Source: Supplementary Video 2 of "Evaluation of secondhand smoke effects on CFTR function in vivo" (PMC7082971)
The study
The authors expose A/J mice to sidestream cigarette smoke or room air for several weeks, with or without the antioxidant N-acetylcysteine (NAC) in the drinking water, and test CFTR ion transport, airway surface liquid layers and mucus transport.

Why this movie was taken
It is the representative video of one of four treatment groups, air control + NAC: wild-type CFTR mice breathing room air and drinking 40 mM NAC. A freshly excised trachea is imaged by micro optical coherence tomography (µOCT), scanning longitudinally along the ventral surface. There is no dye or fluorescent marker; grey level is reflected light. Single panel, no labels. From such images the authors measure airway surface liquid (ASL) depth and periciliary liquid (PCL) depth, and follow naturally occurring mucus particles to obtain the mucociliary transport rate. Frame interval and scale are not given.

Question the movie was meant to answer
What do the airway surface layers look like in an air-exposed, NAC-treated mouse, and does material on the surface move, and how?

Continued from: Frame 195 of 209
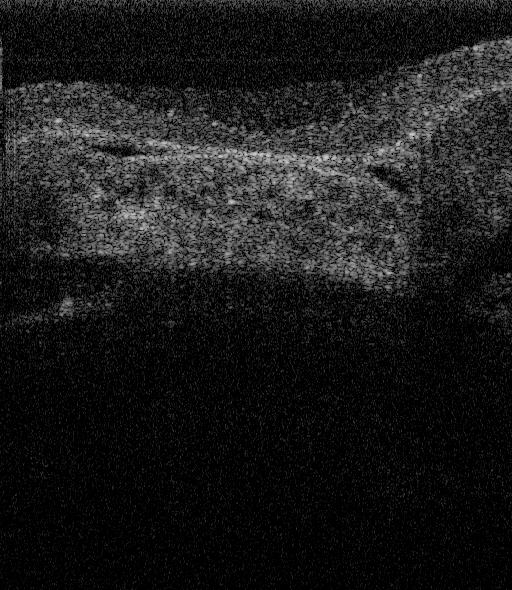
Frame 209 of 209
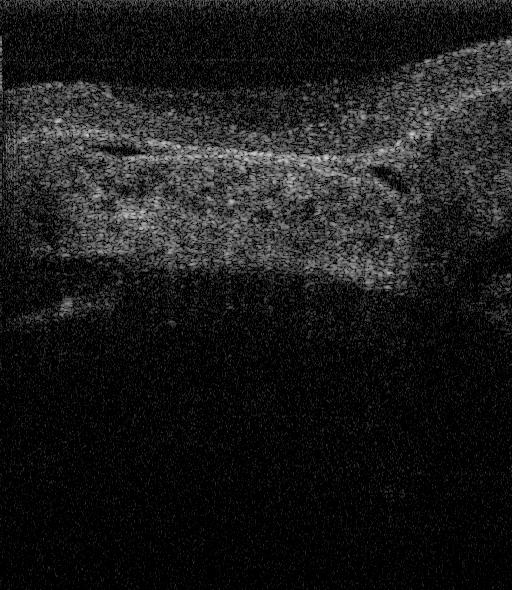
The pool is still circulating at the end. Over the floor, a mucus fleck seen in several views moves toward the steeper slope by about its own width, and a brighter one above the foot of that slope does the same. Liquid along the epithelium still tends the other way, though the signal is weak. On the steeper slope the arc and nearby clusters show at their usual place, as a raised patch with adherent mucus or passing flecks beside it would.

Over the whole movie, cilia on the crests of both rises kept a regular rhythm, the liquid kept its depth with no visible net secretion or absorption, and flecks moved steadily toward the steeper slope at mid-depth while others moved back along the cells. Material on this surface therefore moves in a loop within the pool. Export toward the larynx and a distinct PCL were not shown, and any NAC effect needs the other groups.

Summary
Ciliated and secretory cells line this mouse trachea. Ion transport, including anion secretion through CFTR, keeps the surface wet, and cilia are known to carry overlying mucus toward the larynx. Here the mucosa dips between two rises, probably cartilage rings, and weakly scattering liquid, deeper than the epithelium is thick, fills the dip. From frame 1 to 209 the pool kept its depth and nearly level top, so secretion and absorption produced no visible net change.

On the crests of both rises, patches of surface brightened and dimmed regularly throughout, about every four frames on the steeper rise and every three and a half on the gentler one. This is probably ciliary beating. In the dip, points on the epithelium flickered at fixed places without a clear rhythm.

Throughout, mucus flecks at mid-depth moved toward the steeper slope, each by its own width in about nine frames, or roughly a quarter of the pool's width in a hundred. Close to the epithelium, flecks moved the other way at about half that speed (frames 85–106, 155–190). Near the gentler slope one fleck moved toward the gentler rise, rose and turned back (about frames 112–170). The tissue did not drift: a deep bright point dimmed only around frames 82–87, as flecks passed above it.

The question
The movie answers largely. It shows a pooled liquid layer over an epithelial band, which rests on a strongly scattering sheet. ASL depth is stable but cannot be calibrated, and I could not resolve a distinct PCL.

Material clearly moves. Flecks are carried along at mid-depth (for example frames 7–38, 90–150 and 139–185), and a slower layer next to the cells moves in the opposite direction, so the pool circulates. Fixed points, an arc and a spur on the slopes do not travel. If the layer along the cells is the one cilia drive, clearance here is directed toward the gentler rise, but the laryngeal end is not marked. In a related study the instrument recorded 40 frames per second at 512 lines per frame (PMC3946746). If that holds here, the crests beat at about 10 and 11 Hz, near the 9 Hz reported for unstimulated mouse trachea (PMC2654158). Without a scale I give no transport speed, and any NAC effect requires comparison of whole groups.

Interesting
1. Transport direction depends on height. The mid-depth current is fastest and runs against the layer along the cells, while liquid near the air is slower. In the air-control video of the same study, liquid next to the epithelium also moves opposite to the liquid above. A transport rate read from flecks in a deep pool could therefore report return flow. I am confident of the two directions at mid-depth and along the cells, and less sure that cilia drive them instead of convection. Tracking beads at several heights before and after reversibly stopping cilia, with evaporation and temperature controlled, would test this.

2. Neighbouring patches on one crest keep slightly different rhythms, and I found no orderly progression of phase between them. Cells may beat in small independent groups here. I am sure of the rhythms, but speckle makes phase unreliable. Faster imaging of the crests with flow measured above them would show whether coordination matters for transport.

3. On the steeper slope an arc and a fine spur recur in one place while flecks pass beside them. They may be a raised cell group, anchored mucus or, less likely, a gland opening, since glands in young mice are confined to the most proximal trachea (PMC3968161). I am fairly sure that they are fixed but unsure of their identity. Mucin staining and histology of the same site would help.

4. Liquid collects in the dip, so wall shape may make local ASL depth differ from the depth the epithelium regulates. I am confident of the pooling, but residual liquid from dissection could contribute. Mapping depth along the trachea after tilting, and after blocking CFTR, would separate geometry from ion transport.

